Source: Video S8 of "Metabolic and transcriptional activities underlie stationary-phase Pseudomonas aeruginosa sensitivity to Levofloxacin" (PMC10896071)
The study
The authors grow P. aeruginosa strains PAO1 and PA14 to stationary phase, treat them with Levofloxacin, a fluoroquinolone that inhibits DNA topoisomerases, and follow cell shape, viability and survival, with E. coli for comparison.

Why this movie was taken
It is the first replicate for PA14 ΔrecA, which lacks recA, a key gene of the SOS DNA damage response; wild-type PA14 was filmed separately. Cells were grown 16 h in succinate medium, then seeded on a 1.5% agarose pad made from their own cell-free spent medium with 5 µg/mL Levofloxacin (about 15 times the wild-type MIC) and 16 µM propidium iodide. Drug is present throughout; the paper puts the start of imaging about 30 min after seeding. Single panel: phase contrast (grey) merged with propidium iodide (red), which the authors use to mark non-viable cells. One image every 10 min for 24 h at 37°C; printed clock 00:00 to 24:00 (h:min). Scale bar 10 µm.

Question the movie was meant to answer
Without recA, what happens to the shape, integrity and propidium iodide staining of individual cells during treatment, and when?

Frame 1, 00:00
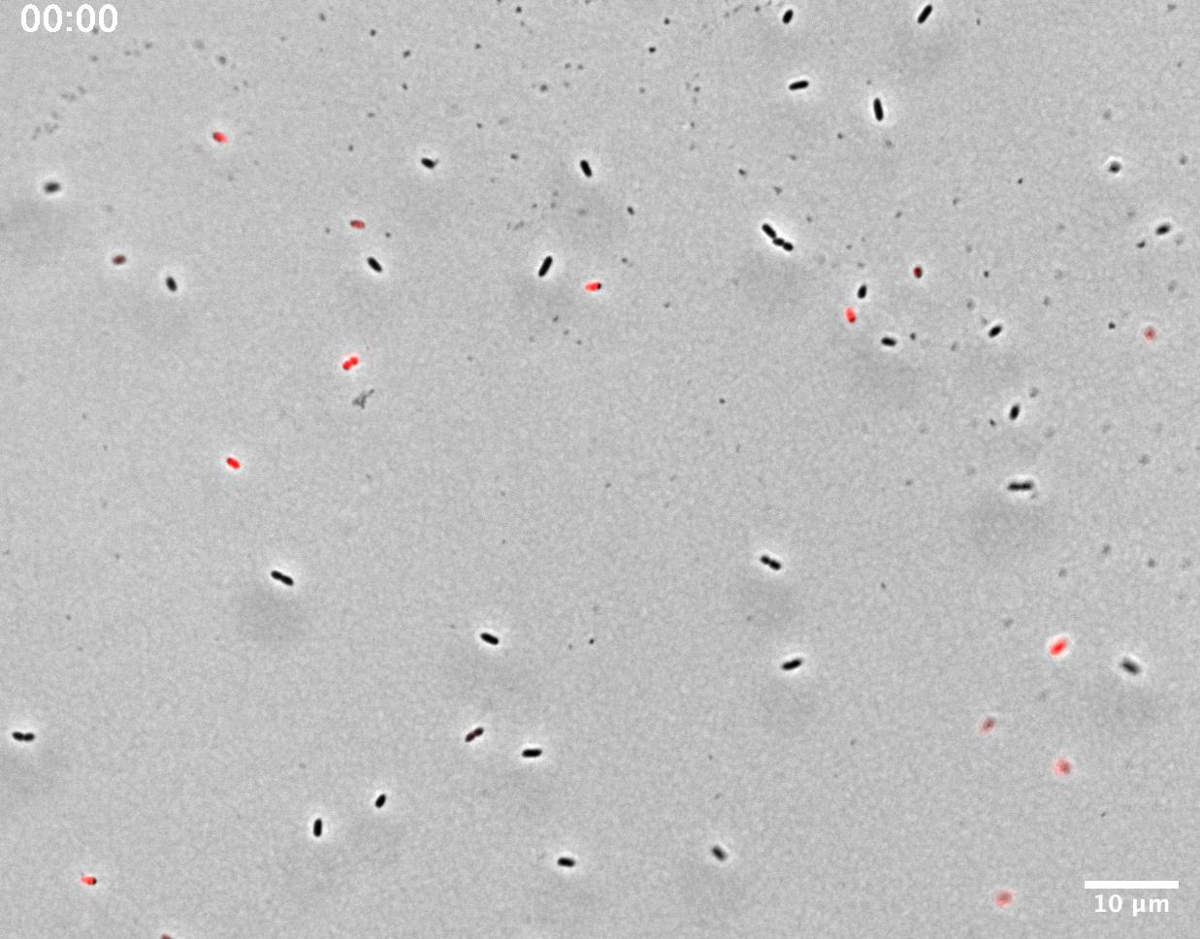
These are stationary-phase P. aeruginosa PA14 cells, and the filming tests how they cope with DNA breaks when RecA is absent. Levofloxacin traps gyrase and topoisomerase IV on cut DNA, and these complexes can become double-strand breaks. Normally RecA coats the exposed single strands, drives recombinational repair and triggers LexA self-cleavage. That switches on the SOS genes, including a division inhibitor that can let damaged cells elongate into filaments. In P. aeruginosa, RecA also relieves repression of the pyocin genes, whose lytic enzymes can burst the cell. The mutant should lack these responses, while spent medium offers little fuel for growth.

For now most cells are compact, phase-dark rods about 1.5–2.5 µm long, dense and propidium iodide-negative, so their envelopes still exclude the dye. Several are constricted at the middle or joined end to end, probably division left unfinished on entering stationary phase. None is filamentous. About a third (15 of 43 cells or joined groups) already carry propidium iodide, from faint to bright, so their membranes are compromised. With about 30 min of drug exposure already elapsed, I cannot tell whether they died in culture, during handling or from the drug. The wild-type movie starts with a similar share stained (26 of 62), so missing RecA need not explain these early deaths. Intact cells are not necessarily able to recover.

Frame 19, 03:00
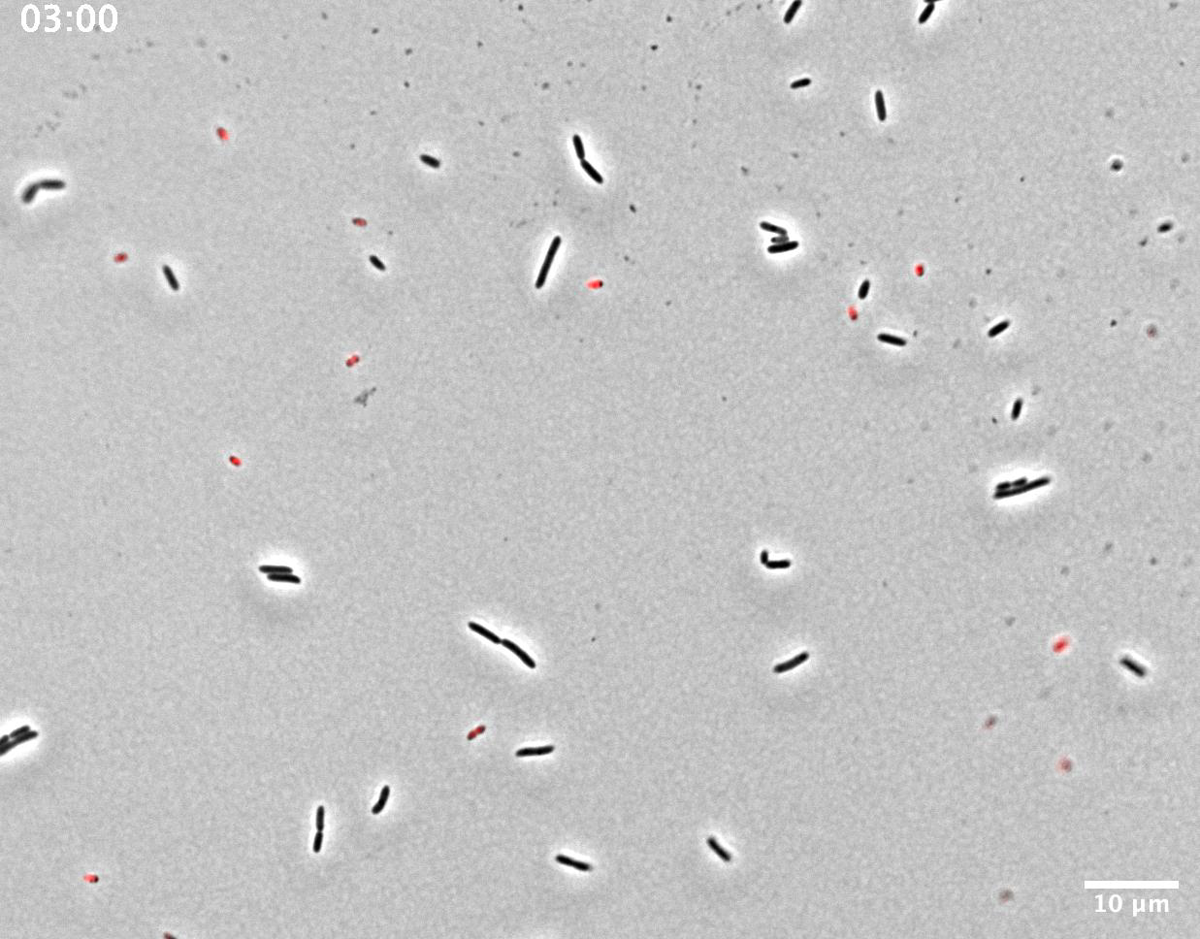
Most of the intact ΔrecA cells have resumed growth despite the drug, so my earlier remark that spent medium offers little fuel was too pessimistic; leftover nutrients, internal reserves or renewed oxygen probably supply it. Trapped topoisomerases have not yet stopped wall synthesis and elongation. Some rods are visibly longer within the first hour, and by now about three-quarters of the lineages have lengthened at least one and a half times. One rod of about 2 µm has become two joined cells of about 4 µm each. A few barely lengthen, suggesting uneven exit from dormancy.

Division also continues: pre-existing pairs separate and slide alongside each other, and single rods constrict anew. This fits a missing SOS division block, though one undivided rod reaches about 6 µm, so an SOS-independent delay remains possible. Chromosome inheritance is not visible here.

The growing cells exclude propidium iodide. Cells that were already stained do not grow. Several of them dim, through bleaching or DNA loss, but at least three that began faint, including a short doublet, brighten steadily, so dye is still entering through slowly failing membranes.

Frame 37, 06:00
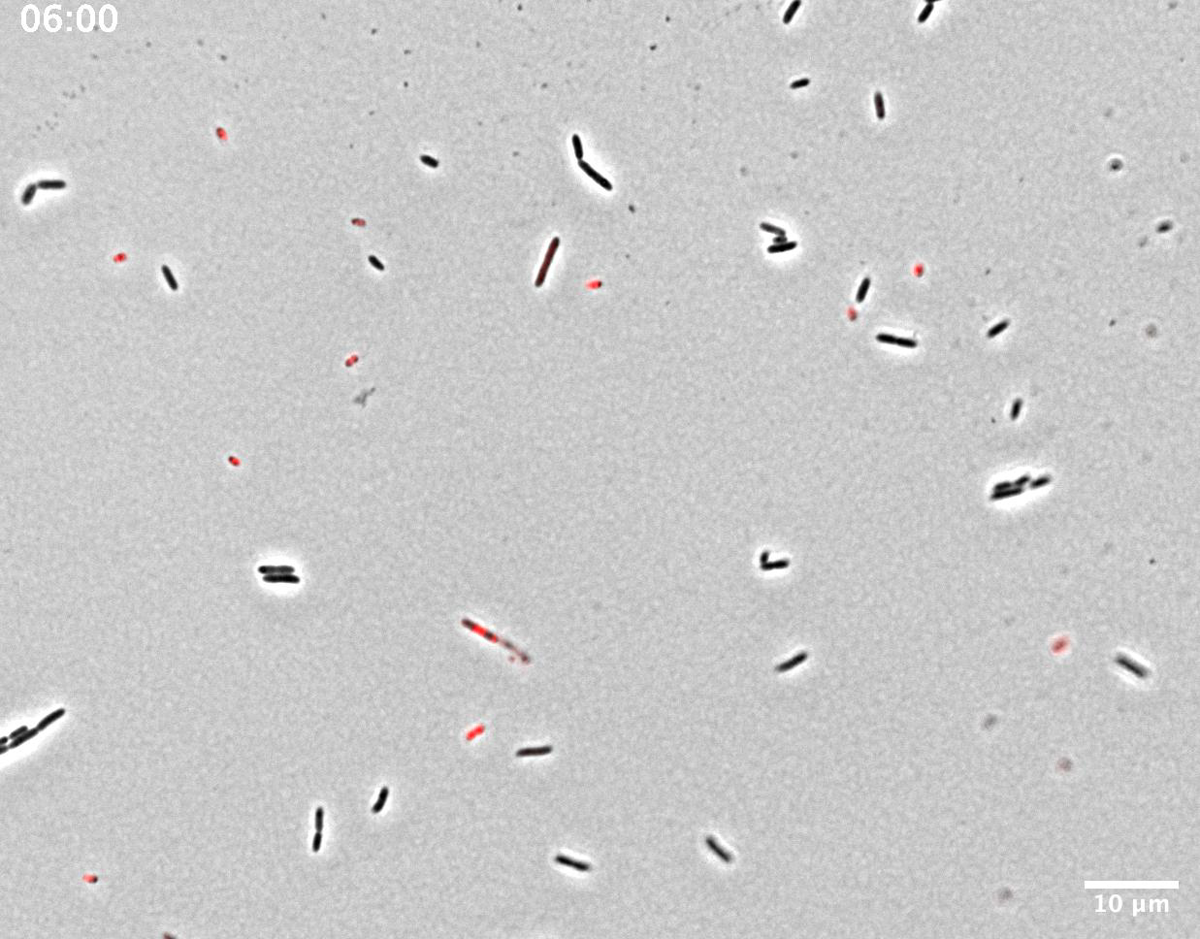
Some of the mutant cells that grew most are now losing their envelopes. In the linked pair of roughly 4 µm daughters, both still exclude the dye at 04:50, but one has turned uneven and patchy since about 04:20; by 05:00 it has collapsed, losing phase density and leaving faintly stained remnants. Its sister keeps its rod shape as propidium iodide appears in patches and then intensifies, probably on unevenly packed DNA. Shared inherited damage or an incomplete septum could explain their near-simultaneous failure.

A separate, undivided rod of nearly 6 µm gives earlier warning. From about 03:20 its dense cytoplasm draws back from the poles, shrinking from 5.7 to 4.4 µm inside an outline that keeps most of its length. At 05:30 the gaps refill and the whole cell pales; dye enters from 05:40. This looks like plasmolysis, a loss of water or solutes behind a still-tight membrane that then gives way, so permeabilization need not mean lysis.

RecA-dependent pyocin induction should be absent, so another route probably breaks the envelope, perhaps growth over unrepaired chromosomes. Two shorter growers also turn faintly positive by 06:00. Others still lengthen, and one long rod in a cluster splits in two. Most short, slow cells remain unstained, consistent with dormancy limiting damage.

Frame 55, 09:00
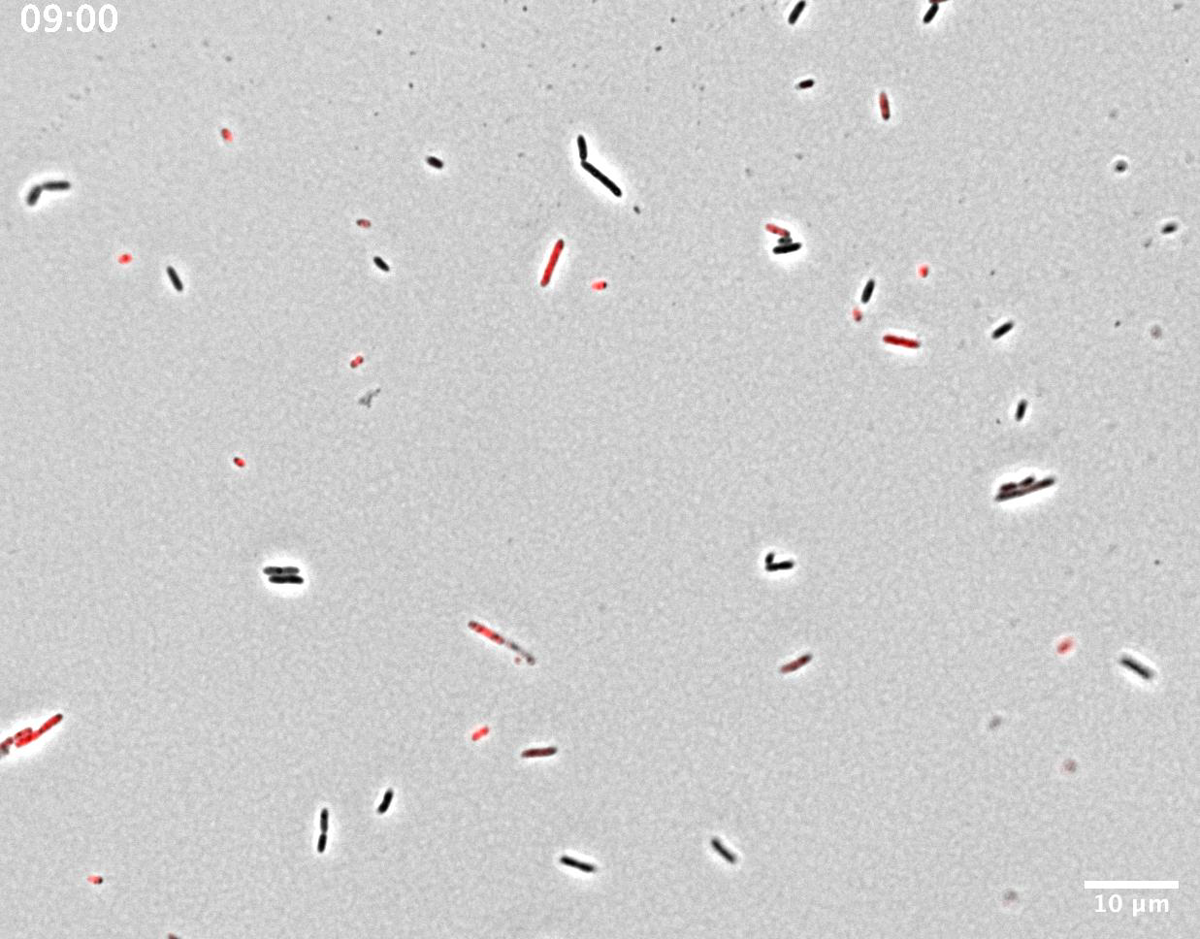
Envelope failure is now spreading through the ΔrecA cells, mostly those that had resumed growth, although one rod that hardly lengthened also turns faintly positive from about 07:40. At the edge of the field, several touching relatives all exclude propidium iodide at 06:40. The outermost stains first, at 06:50, and by 07:20 has collapsed to a pale remnant; the others take up dye from 07:00 and are strongly stained by 07:30–08:00. That near-synchrony again suggests shared damage or physiology, but the order also allows the burst cell to have harmed its neighbours. A separate rod of about 4 µm darkly excludes the dye until around 07:50, then brightens by 09:00. Other rods stain more slowly, and another cluster is only faintly positive, so permeabilization ranges from abrupt to gradual.

Most newly stained cells keep their rod shape, so the wall usually holds even as the membrane leaks; this is only the second collapse. In one side-by-side pair, the upper rod has been paler and more granular than its sister since about 04:00 yet still excludes the dye, perhaps because it has lost cytoplasmic density behind an intact membrane.

Growth does not guarantee death by this time: one long rod, joined to a shorter partner, lengthens to over 5 µm while excluding the dye. Most short, slow cells remain unstained.

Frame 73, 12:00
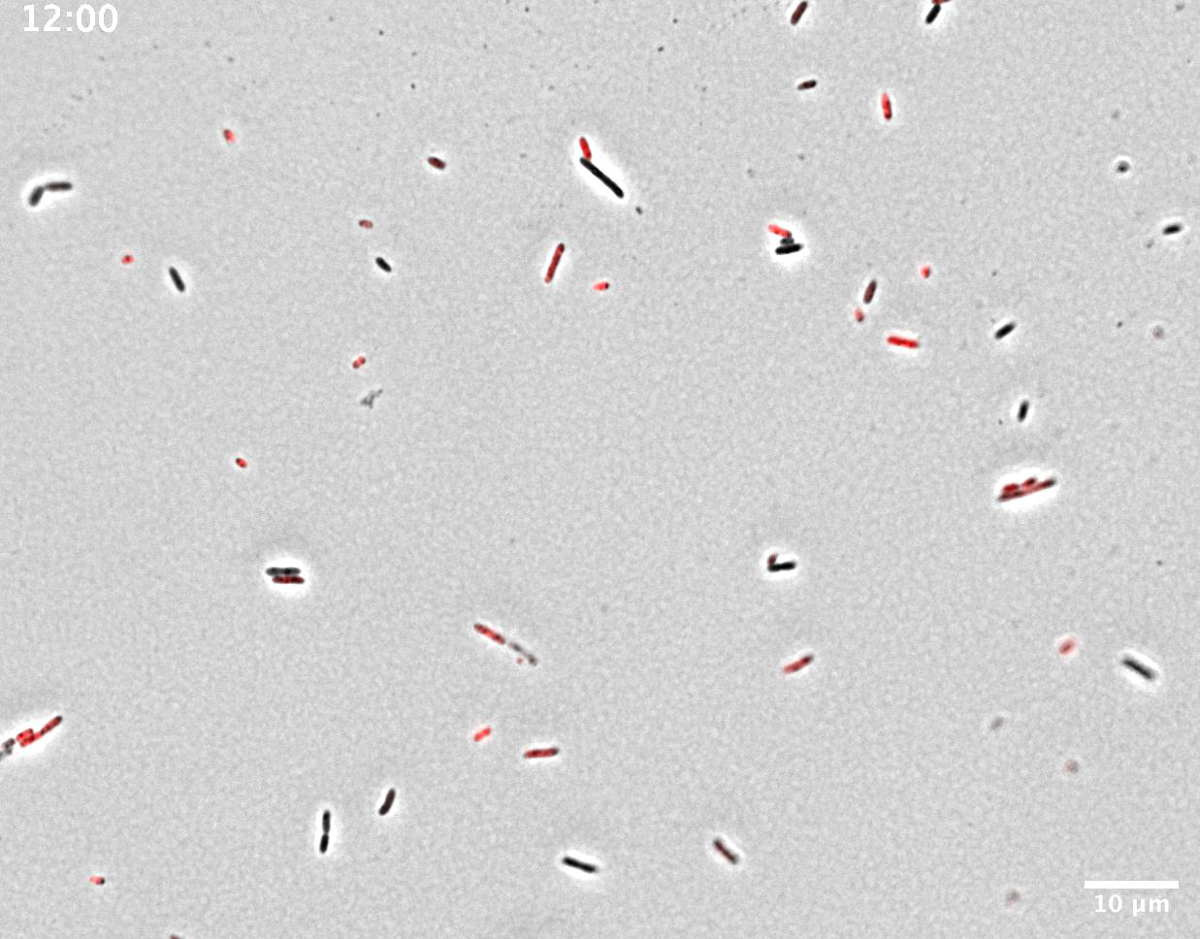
The ΔrecA population has largely stopped growing, and membrane failure now reaches many cells within a short time: between about 10:10 and 11:10 at least seven that had excluded propidium iodide begin to admit it. Most show only a slow, faint rise, but some fail sharply. One short, isolated rod had already begun to leak faintly around 09:00 and is clearer by 11:30. These cells had grown very differently, from barely a third longer to more than doubled, so the extent of growth does not by itself set the time of failure. Breaks accumulating without RecA-dependent repair could explain the delay, but starvation could contribute.

Relatives no longer fail together: the short partner of the long rod stains from 10:50 and is bright by 12:00, while the rod, 5–6 µm, stays dark and unstained. One arm of a V-shaped pair likewise admits a trace of dye alone. In the side-by-side pair, the dense lower rod stains from 10:20 while its pale neighbour still excludes the dye, so paling alone does not predict which cell leaks next.

Stained cells keep their rod shape, but the undivided rod that failed around 05:40 loses almost half its signal between 11:40 and 12:00 and shortens by nearly 1 µm. Other stained cells keep theirs, so bleaching is unlikely; probably its DNA is breaking down or escaping as the dead cell shrinks.

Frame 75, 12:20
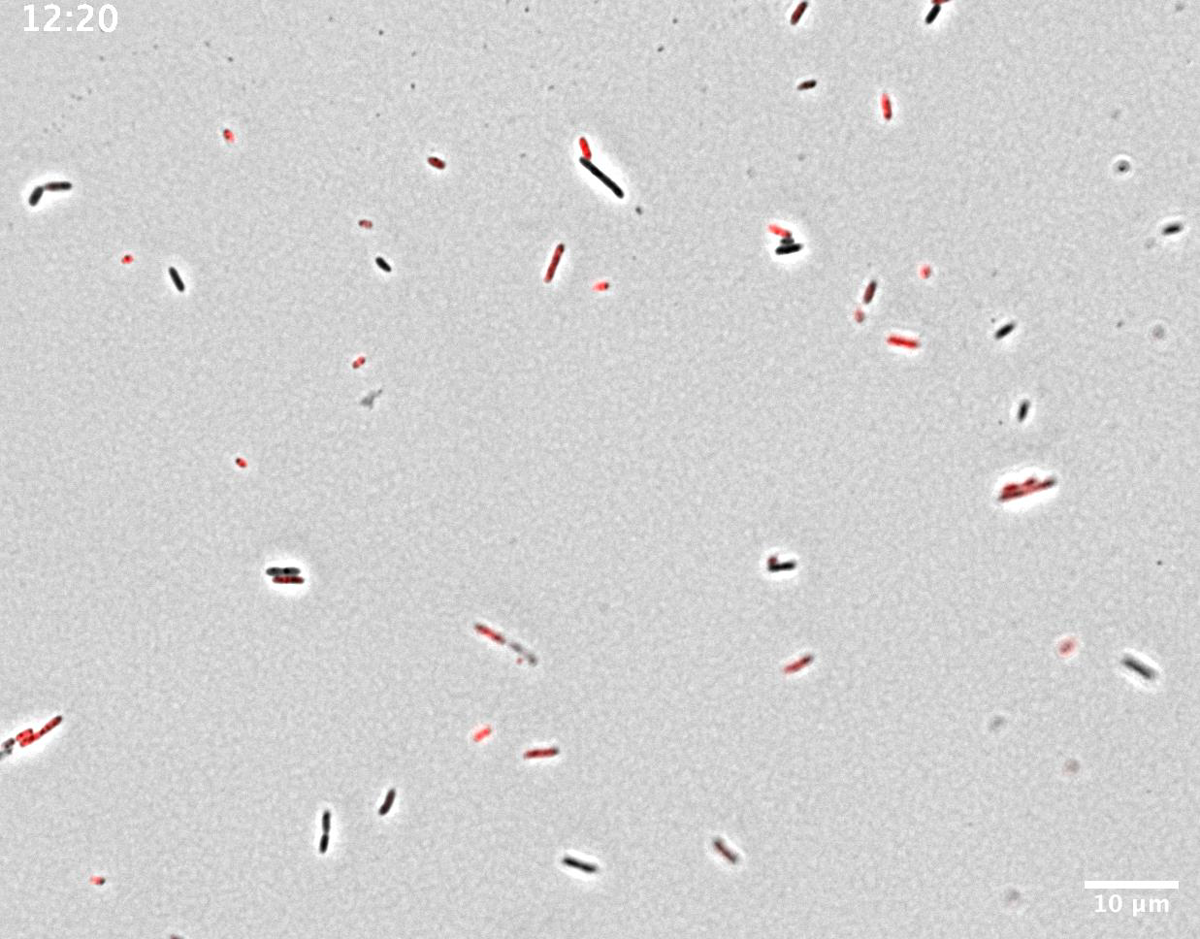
Over these 20 minutes the ΔrecA cells hardly change: no rod clearly lengthens, divides or collapses, and no dark cell becomes strongly propidium iodide-positive. Membrane failure is therefore scattered and now slow between individual cells, unlike the near-synchronous staining of relatives around 07:00. The long 5–6 µm rod still excludes the dye beside its brightly stained partner, so physical contact with a permeabilized cell does not immediately compromise a neighbour.

In the side-by-side pair, the lower cell remains stained and the upper one does not. A short curved rod near the two end-to-end cells carries a weak but steady signal that began around 10:40–11:00, so it is leaking slowly rather than failing now. The stained cells keep their rod outlines, suggesting that their walls persist after the membrane barrier is lost. The dark cells still have dye-excluding envelopes, but this says nothing about whether their chromosomes can be repaired.

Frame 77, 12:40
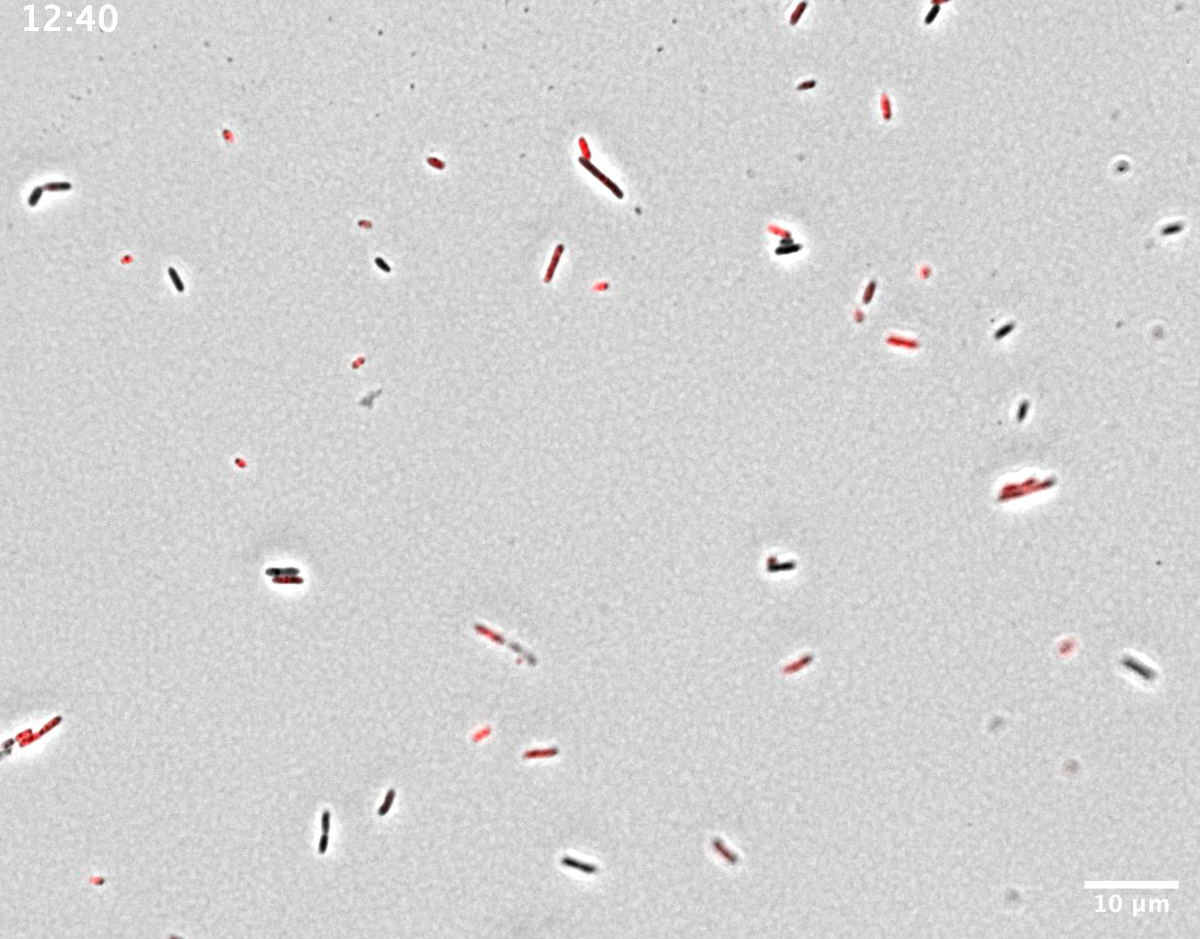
The longest surviving ΔrecA grower is now losing its membrane barrier. The 5–6 µm rod still excludes propidium iodide at 12:30, but by 12:40 a weak signal runs along its whole length. It stays phase-dark and straight without shortening, so the dye is probably entering through a leaky envelope while the wall and most of the dense cytoplasm remain in place. Its staining is much dimmer than its partner's, as expected if entry has only just begun.

The partner began staining around 11:00, so the two cells failed more than an hour and a half apart. If they are sisters, they may have inherited similar chromosome damage but crossed the lethal threshold at different times; delayed harm from the dead neighbour is also possible. Hours of elongation did not protect this rod, and growth over unrepaired breaks may have contributed to its failure.

Elsewhere I see no clear growth, division, lysis or new staining.

